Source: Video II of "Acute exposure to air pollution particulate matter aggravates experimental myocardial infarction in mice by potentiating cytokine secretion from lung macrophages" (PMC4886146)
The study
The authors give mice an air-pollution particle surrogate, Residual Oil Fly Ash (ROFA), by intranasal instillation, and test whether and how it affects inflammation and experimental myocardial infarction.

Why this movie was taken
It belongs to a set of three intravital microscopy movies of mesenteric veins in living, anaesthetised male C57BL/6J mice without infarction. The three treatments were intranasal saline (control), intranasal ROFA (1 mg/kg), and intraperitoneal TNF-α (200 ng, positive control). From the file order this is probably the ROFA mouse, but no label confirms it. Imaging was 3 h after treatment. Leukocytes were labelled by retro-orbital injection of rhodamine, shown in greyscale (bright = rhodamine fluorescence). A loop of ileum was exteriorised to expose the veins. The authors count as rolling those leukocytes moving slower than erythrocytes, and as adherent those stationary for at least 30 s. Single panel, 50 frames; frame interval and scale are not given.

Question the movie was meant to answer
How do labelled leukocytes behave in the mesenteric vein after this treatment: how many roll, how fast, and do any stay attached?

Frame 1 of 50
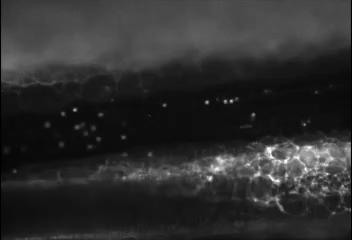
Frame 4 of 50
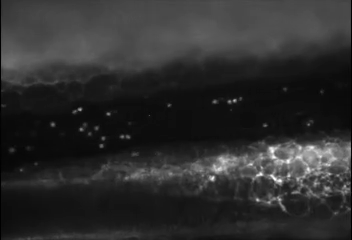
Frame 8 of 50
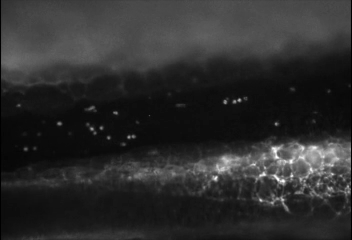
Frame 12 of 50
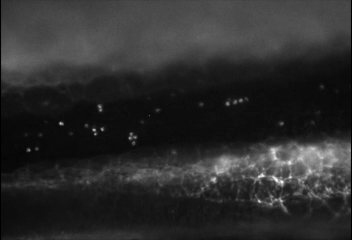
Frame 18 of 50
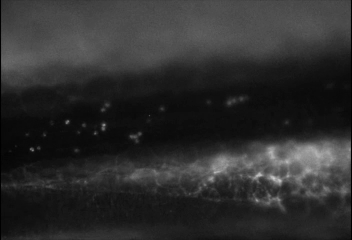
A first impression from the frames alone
Four row leukocytes creep in near lockstep at an almost constant speed while another cell rolls through them. Seen in frames: two bright and two dim members keep nearly the same spacing, within roughly half a cell diameter, for most of the movie. Against the fat they gain only about a tenth of a diameter per frame, and the pace looks much the same early, middle and late. A formerly trailing bright cell catches them, skirts past and later skips away, so the flow is active and the others are not blocked. This steadiness contrasts with the stop-and-go rolling elsewhere. Established knowledge: many load-sharing bonds, or neutrophil tethers and slings, stabilise slow rolling. Inference: the row may be a distinct, bond-rich rolling state set by a local endothelial patch. Alternatively the vein wall may slide slowly relative to the fat, which would make these cells effectively arrested. That would change the count of adherent cells.

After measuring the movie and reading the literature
White blood cell row rolls slowly, not together
Four white blood cells that seem to creep along a vein wall in step are ordinary slow rollers that step mostly independently, and the idea that a special patch of wall slows them failed its direct test in this movie.

First, what failed. I proposed that a fixed slow stretch of vein wall gathers the row. The test this needs uses only cells arriving from upstream, without the row itself. Position then explains speed no better than chance (6 tracks, p=0.50; 4 in the lane, p=0.29). Three of four arriving lane cells do slow from about 2.4-2.7 to 0.75-0.91 px per frame between x=210 and 230, but the fourth slowed earlier, where the others were still fast, and one of the three later sped through the supposed slow stretch at 3-4 px per frame. Slowing after a fast step is also common elsewhere in this vein (10 of 17 tracks). The patch is neither shown nor excluded.

What is seen is simpler. After removing stage drift with the fat and fitting each cell, all four row cells roll at about 0.5 px per frame, against a median of 1.22 for 43 other rollers. They are not arrested on a sliding wall: far-wall fat stays within about 1.3 px of the near fat apart from one mislock, and two of two fixed spots in the lumen barely drift, while the row covers about 20 px. They should not be counted as adherent.

They are not in lockstep either. In four of five pairs measured the steps are nearly uncorrelated, and the two bright cells' gap ranges from 3.9 to 7.1 px. One pair, B2 and D2, keeps a nearly fixed gap (SD 0.31 px); 0 of 26 TNF neighbour pairs was as tight, without matching for speed. One pair cannot show a physical link. The pace is only roughly constant: one cell halves its speed in frames 12-18, partly defocused frames. Low step variation goes with low speed in both movies and is close to measurement noise, so no separate rolling state is needed.

Rolling speed does depend on place more broadly. Speeds of different tracks at the same site, at least ten sampled frames apart, agree in the TNF movie (r=0.56, 0 of 100 nulls) and the ROFA+PBS movie (r=0.41, 0 of 150; 51 tracks), although broken tracks may inflate this. In the main movie it is weak (p=0.04) and absent outside the row lane. The saline movies have too few rollers. The cause, adhesion molecules or local shear, is untested.

The paper plots slow rollers (Fig 2c) but averages speed over 100 um; Figs 3 and 6 add nothing on rows. Place-dependent rolling is known from printed P-selectin bands (PMC3110418), and jumps and tether-stabilised rolling are known. I score this as ordinary slow rolling.

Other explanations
1. Wall sliding, cells arrested: rejected, 0.02. Far-wall fat stays within about 1.3 px of near fat (apart from a frame-7 mislock) while the row moves about 20 px; 2 of 2 fixed in-lumen spots drift 0.028 and 0.012 px/frame.
2. General slowing of flow: rejected; other rollers hold 0.8-1.2 px/frame.
3. Generic skip-then-slow rolling, with bunching by chance: favoured, 0.5; 10 of 17 tracks outside the lane, 18 of 81 in TNF.
4. Local patch of adhesion molecules or low shear (see best explanation): 0.35 together; these two cannot be told apart here.
5. Physical coupling between cells: only B2-D2 is compatible (1 of 5 pairs), 0.1.
6. Distinct bond-rich or sling-stabilised state: not resolvable; 0.1. 
(3 and 4 compete for the cause of bunching; 5 and 6 could add to either.)

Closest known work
Nearest opened: PMC3110418 (passages): HL60 cells roll on printed P-selectin bands, detach at edges and reattach downstream; same: rolling depends on place; differs: engineered surface, cell line. PMC4928115 (passages): rolling neutrophils make microjumps when a tether breaks; same: slow rolling with jumps; differs: flow chamber. PMC8230032 (passages): review of tethers and slings stabilising jerky rolling; same: possible mechanism, untested here. PMC7548125 (abstract only): endothelial receptor clustering aids rolling. Left as new: nothing firm; a tight B2-D2 pair (1 case) and place-dependent speed in two movies of this set. From memory, not tested: uneven P-selectin and ICAM-1 among venule endothelial cells; searches did not return it.

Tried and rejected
My first reading, a slow patch organising the row, was tested without the row members and failed; lowered from 0.75 to 0.35. Wide-search wall registration locked onto cells; wall patches A and C in a check were contaminated. Nearest-neighbour tracks confused B1, T and D1 when defocused, so the row was fitted instead.
Tests not possible: adhesion molecules, shear and tethers were not imaged; frame interval and scale are not given. Weaknesses of the cross-time test: broken tracks of one slow cell can count as two cells and inflate r; shifted nulls also move tracks out of dense areas. No speed-matched null was made for the B2-D2 gap.

